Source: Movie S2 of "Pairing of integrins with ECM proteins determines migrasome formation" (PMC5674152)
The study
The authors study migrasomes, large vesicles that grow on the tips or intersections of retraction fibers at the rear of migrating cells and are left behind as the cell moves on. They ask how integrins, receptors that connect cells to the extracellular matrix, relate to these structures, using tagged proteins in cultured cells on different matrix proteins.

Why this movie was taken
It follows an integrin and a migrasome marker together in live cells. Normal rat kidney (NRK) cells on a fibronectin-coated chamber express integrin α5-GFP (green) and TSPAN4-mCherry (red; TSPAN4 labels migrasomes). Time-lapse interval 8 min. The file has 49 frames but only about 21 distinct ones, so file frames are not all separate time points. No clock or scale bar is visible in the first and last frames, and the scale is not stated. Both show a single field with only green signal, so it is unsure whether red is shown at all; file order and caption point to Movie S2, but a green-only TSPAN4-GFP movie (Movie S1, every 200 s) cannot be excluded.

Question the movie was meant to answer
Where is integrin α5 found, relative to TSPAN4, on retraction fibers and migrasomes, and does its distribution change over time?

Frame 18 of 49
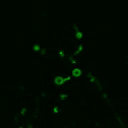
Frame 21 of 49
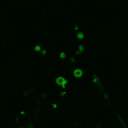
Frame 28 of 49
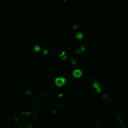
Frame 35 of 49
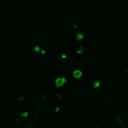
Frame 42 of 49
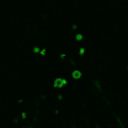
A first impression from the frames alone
Broken fibers leave beaded local bodies that could be precursors of small extracellular vesicles. Seen: after the breaks, each fiber is replaced by compact or multi-lobed bodies near its old path. The fork remnant shows several connected lobes in frame 28, two in 31-33, and further shape changes to 49. The body at the curved fiber end loses most of its signal between 38 and 40, and the one beside the leftmost migrasome nearly disappears in 49. Established: later work describes small vesicles, called retractosomes, generated from broken retraction fibers. Inference: the lobes may be a tube pearling toward such vesicles, and the abrupt losses may be release. The movie would then follow fiber breakdown live rather than only migrasome persistence. No released vesicle is seen, and the lobes could be a folded tube.

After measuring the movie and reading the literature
Broken cell threads collapse into wobbling tethered lumps
When the thin threads left behind by a crawling cell snap, they are replaced by small bright lumps that wobble on the spot, and one of these then dims lastingly, but nothing in the movie shows a lump dividing into small vesicles.

When the trailing threads of a migrating cell snap in this movie, bright lumps are left behind. The first reader asked whether they are a tube pearling into small extracellular vesicles. The tests that would decide (z-stacks, electron microscopy, collected medium) cannot be run on this file, so the cause stays open.

The lumps are real: they follow in all four stretches that break, in one field with 21 distinct images. Recoil of the thread predicts that its marker is kept. That holds for the left fork arm (after/before 1.05) and for the fork pooled (0.97 up to frame 47), but not for the right arm (0.65), the link (0.60, one pre-break image) or the curved fiber. Collapse with full conservation is therefore 1 of 4; the rest lose signal by release, defocus or leaving the measured region.

The lobes do not build up. The mid-arm body separates into two parts in 6 of 14 images after the break and is single in 8, including the last four. A third lobe at frame 28 is visible only by eye. Its shape is as different after one interval as after eight (correlation 0.61 for both), while a stuck-down migrasome scores 0.99 and 0.98. A floppy tethered remnant fits this better than progressive beading, and the paper says that retraction fibers sway. But spots are only about 3 pixels wide, so retractosome-sized beads could sit unseen inside.

The losses are weaker than they look. Large one-step drops are common among free bodies: 13 in eight regions, and 6 of the 11 with later images recover, though some reflect bodies crossing the region edge. The curved-fiber end drops 78% and stays low for five images while migrasomes remain sharp, so detachment of a piece is about an even bet; no piece is seen leaving. The body beside the left migrasome dims only in the last image and cannot be judged.

The other movie shows threads breaking into pieces and dots, partly confounded by fading. It also suggests that the captions are swapped: the file listed as S1 is the two-color integrin movie, so this file is most likely TSPAN4-GFP every 200 s, and the remnants say nothing about integrin.

The source paper states breakage and swaying but no remnants. Reviews already describe broken retraction fibers pearling into 50-250 nm vesicles; the primary paper could not be opened. The idea is known, and this movie lacks the resolution to add to it. What remains is a modest description: remnants that wobble in place for tens of minutes.

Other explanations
1. Pearling toward small vesicles (retractosomes), about 15% as the cause of visible lobes. For: reviews say broken retraction fibers pearl into 50-250 nm beads within minutes; signal falls in 3 of 4 stretches, as shedding would give. Against: separable parts never exceed 2 and revert to 1. Beads below the blur limit are not excluded.
2. Local movement out of focus explains the dimmings: about 45% at the curved end, about 65% beside the left migrasome. For: 6 of 11 large drops with later images recover; the left-body drop is the final image. Against, at the curved end: it never exceeds 31% of its earlier signal in five images. Some drops in the lower field are bodies leaving a fixed region, so the recovery count is approximate.
3. Scan-motion distortion adds lobes, about 35% as a contributor. Only free bodies change shape; not testable without line timing.
4. Bleaching or whole-field defocus, under 5%: the migrasome ring keeps its brightness and hollow profile.
5. Debris landing from the medium, under 10%: the bodies lie on the old fiber paths and the fork total is 0.97 of its earlier value.

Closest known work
Nearest opened: PMC11473597 (passages): retractosomes are 50-250 nm, beads-on-a-string along broken fibers, formed within minutes, distinct from mere membrane fragments. Same setting; this movie cannot make that distinction.
PMC7617726 (opened by passages): broken retraction fibers pearl into small connected spheres. Same proposed mechanism; no time course of tethered remnants in the passages read.
PMC9525614 (Wang et al. 2022, the primary retractosome paper): tried, not available in the tool; known only through those reviews.
PMC9950420 (opened by passages): tension-driven pearling of TSPAN4 tubes, leading to migrasomes rather than debris.
PMC9023195 (opened by passages): only general statements that fibers break. PMC11187097 (opened, no match).
PMC5674152 (source, opened): breakage and swaying stated, remnants not described.
PMC4490561 (not opened, abstract opening): beads-on-a-string vesicles in dying monocytes; a different setting.
Left as new: only a descriptive detail, that remnants wobble in place for tens of minutes without a steady gain in lobes, from one field.

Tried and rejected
My first draft claimed marker-conserving collapse in general; testing every stretch limited it to the left arm (1.05), with 0.65 and 0.60 elsewhere. The curved fiber had no pre-break window in a check (a window error), so a check values are used. The first right-arm capsule partly lost its body; the wider one still gives 0.65. Lobe counting by upsampled peaks gave 1 or 2 with no trend; threshold splitting agreed, never more than 2. Looking for the lost curved-end piece at frame 40: several gains, all at bodies already moving, none attributable. Fragment counting in the two-color movie: fork window 11 to 33-38 pieces, longest 689 to 94-152 skeleton px, but red fades from 70 to 27 and the threshold is relative, so part may be fading. Red signal in the main movie: only a few weak pixels.

